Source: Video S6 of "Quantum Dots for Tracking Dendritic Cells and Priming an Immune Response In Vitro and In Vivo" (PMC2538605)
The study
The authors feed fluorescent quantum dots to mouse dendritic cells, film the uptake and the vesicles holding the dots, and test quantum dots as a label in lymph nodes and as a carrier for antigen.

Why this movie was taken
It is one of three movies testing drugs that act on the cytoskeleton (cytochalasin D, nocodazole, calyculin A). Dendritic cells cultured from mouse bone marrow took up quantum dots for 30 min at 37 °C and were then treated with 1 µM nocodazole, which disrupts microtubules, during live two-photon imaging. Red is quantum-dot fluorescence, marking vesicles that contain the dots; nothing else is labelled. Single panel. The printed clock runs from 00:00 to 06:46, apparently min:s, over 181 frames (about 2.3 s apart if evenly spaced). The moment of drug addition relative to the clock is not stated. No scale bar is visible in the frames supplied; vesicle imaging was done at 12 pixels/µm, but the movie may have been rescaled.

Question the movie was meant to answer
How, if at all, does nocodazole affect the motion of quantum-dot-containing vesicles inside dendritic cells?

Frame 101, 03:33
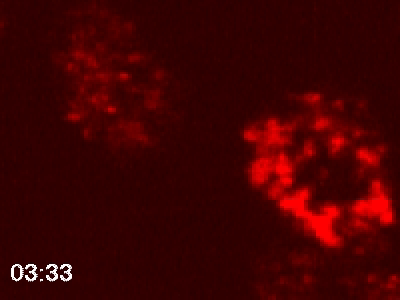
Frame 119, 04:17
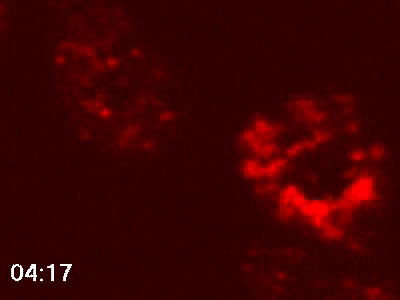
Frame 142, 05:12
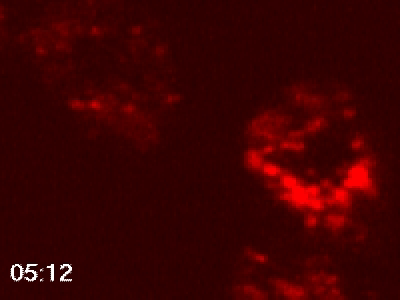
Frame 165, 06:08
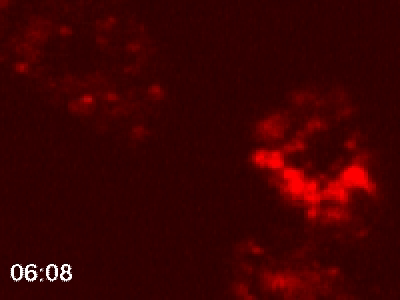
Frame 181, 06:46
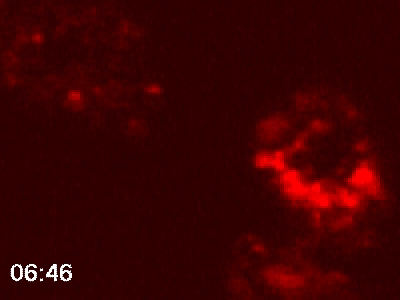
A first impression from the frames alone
Vesicles stop exchanging neighbours after the nocodazole label, and the pattern becomes nearly frozen. Frames: before the break, clusters split and regrouped within 5 to 20 s. From about 04:36 to 06:46 the same flank chain and corner cluster stay recognisable. Established: endosomes in many cells are carried by motors on microtubules, and nocodazole depolymerises dynamic microtubules. Inference: most of the fast stirring of quantum-dot vesicles in this dendritic cell depends on microtubules, and what remains is slow shared drift. One cell, no labelled tubulin and no vehicle control limit this. The optical plane also changed at the break, so a less mobile layer could be in view.

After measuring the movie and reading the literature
Vesicles nearly stop after nocodazole, as reported
In the brightest of three visible dendritic cells, dot-filled vesicles almost stop rearranging within about a minute and a half after a microtubule-breaking drug is added, as the paper itself reports, but a dimmer neighbour shows no clear slowing.

What cannot be tested comes first. This is one movie of one drug addition, with no vehicle, washout, tubulin label, logged temperature or second depth. Of two cells measurable on both sides of the break, one nearly stops and one does not.

Before the drug, vesicles in the bright dendritic cell constantly reshuffle. With cell drift removed, pattern correlation after 22 s is 0.39-0.46, with no significant slope across the pre-break frames. A break follows: two black frames, a repeated defocused title image, then a shifted, refocused field.

The freezing is real, but it does not begin at frame 101. Just after refocus the cell rearranges at about its earlier rate; correlation over 10 s then climbs during about 90 s of printed clock from 0.56 to about 0.9. By frames 145-181 the 22 s value is 0.82. Equal blurring, dimming with noise, patch registration, compressing bright pixels, and using only the upper half of the cell all preserve the change. Some motion remains: after 41 s the value is 0.72.

Two other drug movies with a similar interruption show no clear slowing, apart from a very slight rise with cytochalasin D and wide variation with calyculin A. This argues against handling or illumination. Cooling an undrugged cell slows vesicles in 2 of 2 coolings, reversed in 2 of 2 rewarmings. So the measure detects true slowing, and cooling is a serious rival. The stated 37 C control, the other drug movies and the lasting effect make it less likely. Microtubule loss is the best explanation, but it is inferred.

The paper already says this. It reports vesicle arrest, cites this movie, plots tightly confined nocodazole tracks beside three mobile conditions, and calls arrest expected. Fig S3 shows intact actin after nocodazole but neither motion nor microtubules. Related work tracks endocytic vesicles under nocodazole in A549 cells and endosome tubules in dendritic cells.

What is left beyond the passages I read is minor. Arrest is gradual, and it is not evident in the dim left cell, whose rate of rearrangement is unchanged (9-frame to 1-frame ratio 0.56-0.58 before, 0.52 after) although the bright cell dimmed to a tenth would still reveal arrest. The lower-edge cell slows late but has no pre-break measurement. The left cell has few spots, was cropped by the frame edge, and may be deforming, so this is only a lead. The main finding is sound and ordinary.

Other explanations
1. Cooling on drug addition (about 10%). FOR: cooling alone slows vesicles in S4: 10-frame value 0.30 at 37 C, 0.61 at 27, 0.39 at 37, 0.60 at 23, 0.31 at 37; Q10 about 2. AGAINST: Methods state 37 C held by perfusion under the coverslip, S5 and S7 additions do not slow, the effect grows and persists for 3 min, and the left cell does not slow. No logged temperature, so not excluded.
2. A quieter optical plane (about 4%). FOR: shift, defocus and signal loss at the break. AGAINST: the cell is still mobile just after refocus (0.56 at frame 106), with slowing developing in one continuous sequence. Slow creep of focus cannot be excluded from one plane.
3. Light damage or deterioration (about 5%). FOR: long two-photon imaging, gradual onset; the brightest cell could absorb most. AGAINST: no significant pre-break slope, no clear slowing in S5 or S7, filmed at least as long.
4. Blur, noise, drift, saturation or repeated frames (about 1%): matched blur and noise, registration, intensity compression and half-cell tests all retain the effect.

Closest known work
PMC2538605 (source, opened; not every section read): nearest. Same movie, same conclusion, tracks plotted. Left as new: only the onset time course and the unslowed dim cell.
PMC9035719 (opened in part): 3D tracking of endocytic cargo with nocodazole and latrunculin A; same question, but A549 cells and 60 uM for at least 30 min.
PMC7156633 (opened in part): live early endosomes in nocodazole-pretreated bone-marrow dendritic cells; tubules form but do not detach. Same cell type and drug, different read-out.
PMC3423045 (opened in part): cites earlier work on microtubule-driven movement of MHC class II compartments in dendritic cells.
PMC6496536 (opened): no mention of nocodazole found.
PMC3447934 (search abstract only, not opened): paclitaxel reduces directed velocity of quantum-dot-labelled EGF receptor traffic by 30%.

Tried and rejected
Unstable segmentation boxes were replaced by fixed boxes. First S4 windows at 37 and 23 C spanned scene cuts and were remeasured within scenes. S4 frame spacing is not known, so its values are not compared in size with the nocodazole movie. Blur, noise, saturation and one dominant cluster were tested as causes and rejected. Arrest in the left cell was sought by patch registration, three-frame averaging, log intensities and spot linking: no clear slowing, although its brightest spots took smaller one-frame steps late (1.27 against 1.77 px, n 86) and 3-frame steps did not fall consistently. Searches for cell-to-cell differences gave no direct match.

